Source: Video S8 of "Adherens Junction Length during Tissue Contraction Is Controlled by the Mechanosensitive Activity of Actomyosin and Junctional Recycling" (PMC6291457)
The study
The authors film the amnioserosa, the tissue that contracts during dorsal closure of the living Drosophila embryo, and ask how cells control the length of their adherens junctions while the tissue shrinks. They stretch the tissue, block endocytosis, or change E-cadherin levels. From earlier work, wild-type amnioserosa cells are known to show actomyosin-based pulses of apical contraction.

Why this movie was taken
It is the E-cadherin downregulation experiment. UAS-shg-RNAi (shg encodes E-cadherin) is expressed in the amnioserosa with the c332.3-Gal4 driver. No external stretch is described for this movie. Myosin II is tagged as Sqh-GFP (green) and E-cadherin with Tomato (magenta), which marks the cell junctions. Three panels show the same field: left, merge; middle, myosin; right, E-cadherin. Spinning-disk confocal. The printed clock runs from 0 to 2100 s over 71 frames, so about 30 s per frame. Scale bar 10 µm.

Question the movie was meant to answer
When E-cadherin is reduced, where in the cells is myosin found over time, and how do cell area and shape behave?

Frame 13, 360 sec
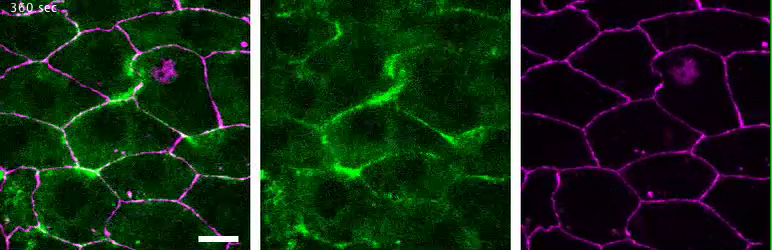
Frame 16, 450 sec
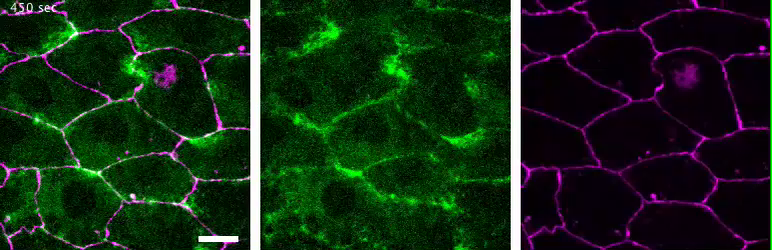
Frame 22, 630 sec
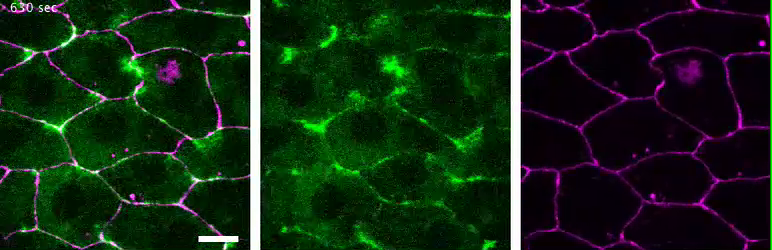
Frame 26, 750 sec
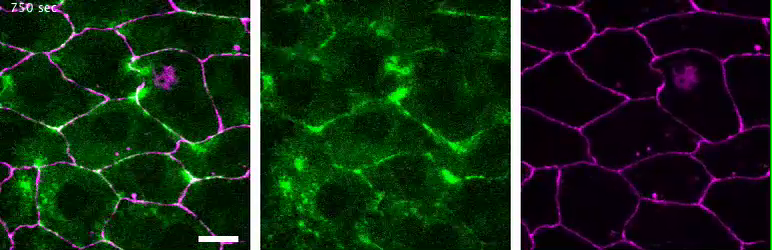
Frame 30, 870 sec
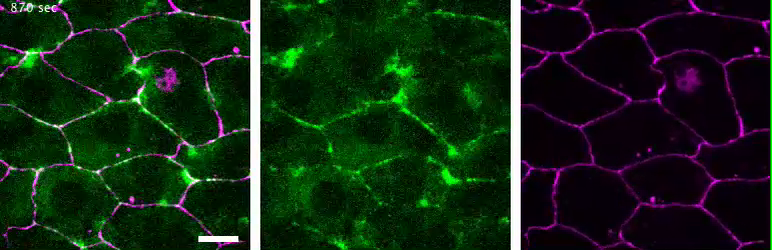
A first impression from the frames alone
Medial pulsing and wavy junctions cluster at the left margin of one knockdown field. The left-edge cell pulses repeatedly, with peaks noted near 300, 700, 990, 1320, 1660 and 1860 s. Very compact foci also recur in the top-left corner around 1260–1410 and 1500–1740 s. E-cadherin borders there become wavy, while central and right-hand cells keep smooth outlines and mostly junctional myosin. The two behaviours coexist under one genotype. Inference: knockdown or driver strength may vary between cells, so the margin cells could retain more E-cadherin; tissue position or tension could also differ. The bright border between the left-edge and lower-left cells is compatible with a dose effect but does not prove it. If true, the movie contains an internal dose comparison.

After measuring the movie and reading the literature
One cell keeps pulsing in cadherin-depleted tissue
In one fly embryo depleted of an adhesion protein, 1 of 16 measured cells kept pulsing steadily while the rest pulsed rarely or irregularly, and the adhesion protein left in each cell did not, across the field, predict which cells pulsed.

What cannot be tested comes first: this is the only E-cadherin RNAi movie, and it carries no driver reporter or tension measure. The cause of any difference between cells is therefore open.

The paper says that lowering E-cadherin moves myosin to junctions and arrests contractile pulses. The first reader saw pulses and wavy borders persist at the left margin and proposed that those cells kept more E-cadherin.

The pulsing is real in one cell. Of 16 tracked cells, the left-edge cell shows seven medial myosin foci in 35 minutes and ranks first in 9 of 12 detector settings. At a strict setting it has six events, six cells have one or two, and nine have none. In the wild-type movie before stretch, 13 of 13 cells pulse. The other left cells add only a weak excess: the group difference is below p 0.05 in 2 of 12 settings, two further measures show none, and cells elsewhere also pulse at looser settings. The grouping was made after looking, and a similar left-right gradient appears in wild type at one setting.

The wavy-border half does not hold as a left-margin feature. The two least straight of 34 borders are central, and left borders are only marginally less straight (p 0.07). Left cells are cropped, so their area pulsing cannot be judged. Five enclosed central cells have low area fluctuation, agreeing with the authors' average.

For dose, the evidence is mixed. Across the field, tagged E-cadherin does not predict pulse number in any setting, nor differ between left and other cells. The cell with the most E-cadherin has no strict pulses, nor do two cells close to the left-edge cell's level. But the left-edge cell itself ranks third of 16 and is 14-20% brighter than three neighbours in every time window; two of its borders have the highest integrated signal of 34. Shorter and wavier borders are brighter, so this could follow from contraction rather than cause pulsing. A simple dose rule is unsupported; dose in this one cell is not excluded.

The source gives reason to expect variation: a legend calls Gal4-driven expression patchy, and Fig. 5B overlaps wild type. Fig. S5B plots three steady cells. Stretched wild-type tissue also has a few pulses left, 2 of 11 cells in a short window.

I conclude that arrest is incomplete in this field, with 1 clear exception in 16 cells. That is a caution about 'arrested', and ordinary knockdown variability is the likeliest, untested reason.

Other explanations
1) Residual E-cadherin dose (the reader's reading), about 25%, raised after checking. For: LE exceeds its 3 neighbours in every time window; its borders with C4 and L2 have the 1st and 2nd highest integrated signal of 34 (247, 243). Fig. S4D legend calls Gal4-driven mCherry-Moe 'patchy', though the driver there may be c381. E-cadherin vs area CV rho 0.44, p 0.07. Against: no correlation with pulse count; quiet cells TL2, C1, R2 match LE; peak intensity of LE-C4 is 18th of 34; non-pulsing C3-B3 has integrated signal 241. Shorter borders are brighter (rho -0.45, p 0.008) and wavier ones brighter (rho 0.39, p 0.024), so LE's signal may be a consequence of contraction. LE E-cadherin does not follow its foci in time (rho -0.02). Borders are shared by two cells, so single-cell dose is poorly read.
2) Local tension or tissue position, about 15%. For: stretch arrests pulses (paper); left-left borders slightly less straight (p 0.07). Against: not significant; area no predictor (rho -0.16 to 0.38, p > 0.14). Tension not measured.
3) Focal-plane tilt, about 10%. Nuclear-shadow contrast, a rough proxy, 0.558 left vs 0.549 other (p 0.83). LE's high medial background keeps this open.
4) Compression: large frame differences every 15 frames do not match LE's peaks. Unlikely.

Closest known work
PMC6291457 (source, passages, figures and supplement opened): nearest. Same movie; average arrest, wide cell spread, patchy driver. Left as new: one steadily pulsing cell among 16, and a per-cell comparison with residual E-cadherin that gives no correlation. PMC4656187 (passages opened): WT amnioserosa medial myosin pulses, periods 1.5-6 min, which include LE's ~305 s; no knockdown. PMC3997421 (passages opened): Gal4-driven actomyosin changes and E-cadherin FRAP; no shg-RNAi. PMC3208594 (passages opened): reduced DE-cadherin in dorsal closure; not pulsing. PMC3174941 (abstract only): DRhoGEF2 loss reduces pulsations; different gene.

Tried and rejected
First segmentation leaked and split cells; replaced by hand-placed seeds. A fixed threshold counted steady junction-side myosin in R3 and Nuc as medial foci, so 12 settings were used. A 98th-percentile contrast measure showed no left excess (2.55 vs 2.68, p 0.74), and medial focus area also did not separate the groups (p 0.15): both count against clustering, though the first is insensitive to LE because of its bright background. Another detector gave left 1.57 vs other 1.24 per 10 min (p 0.32) and 1.24 vs 0.64 (p 0.052). Borders wavier as they shorten: weak (median rho -0.14, 22 of 34 negative). My first draft said E-cadherin was no higher in LE than in its quiet neighbours; a check shows that was wrong and it is withdrawn. A check returned nothing.

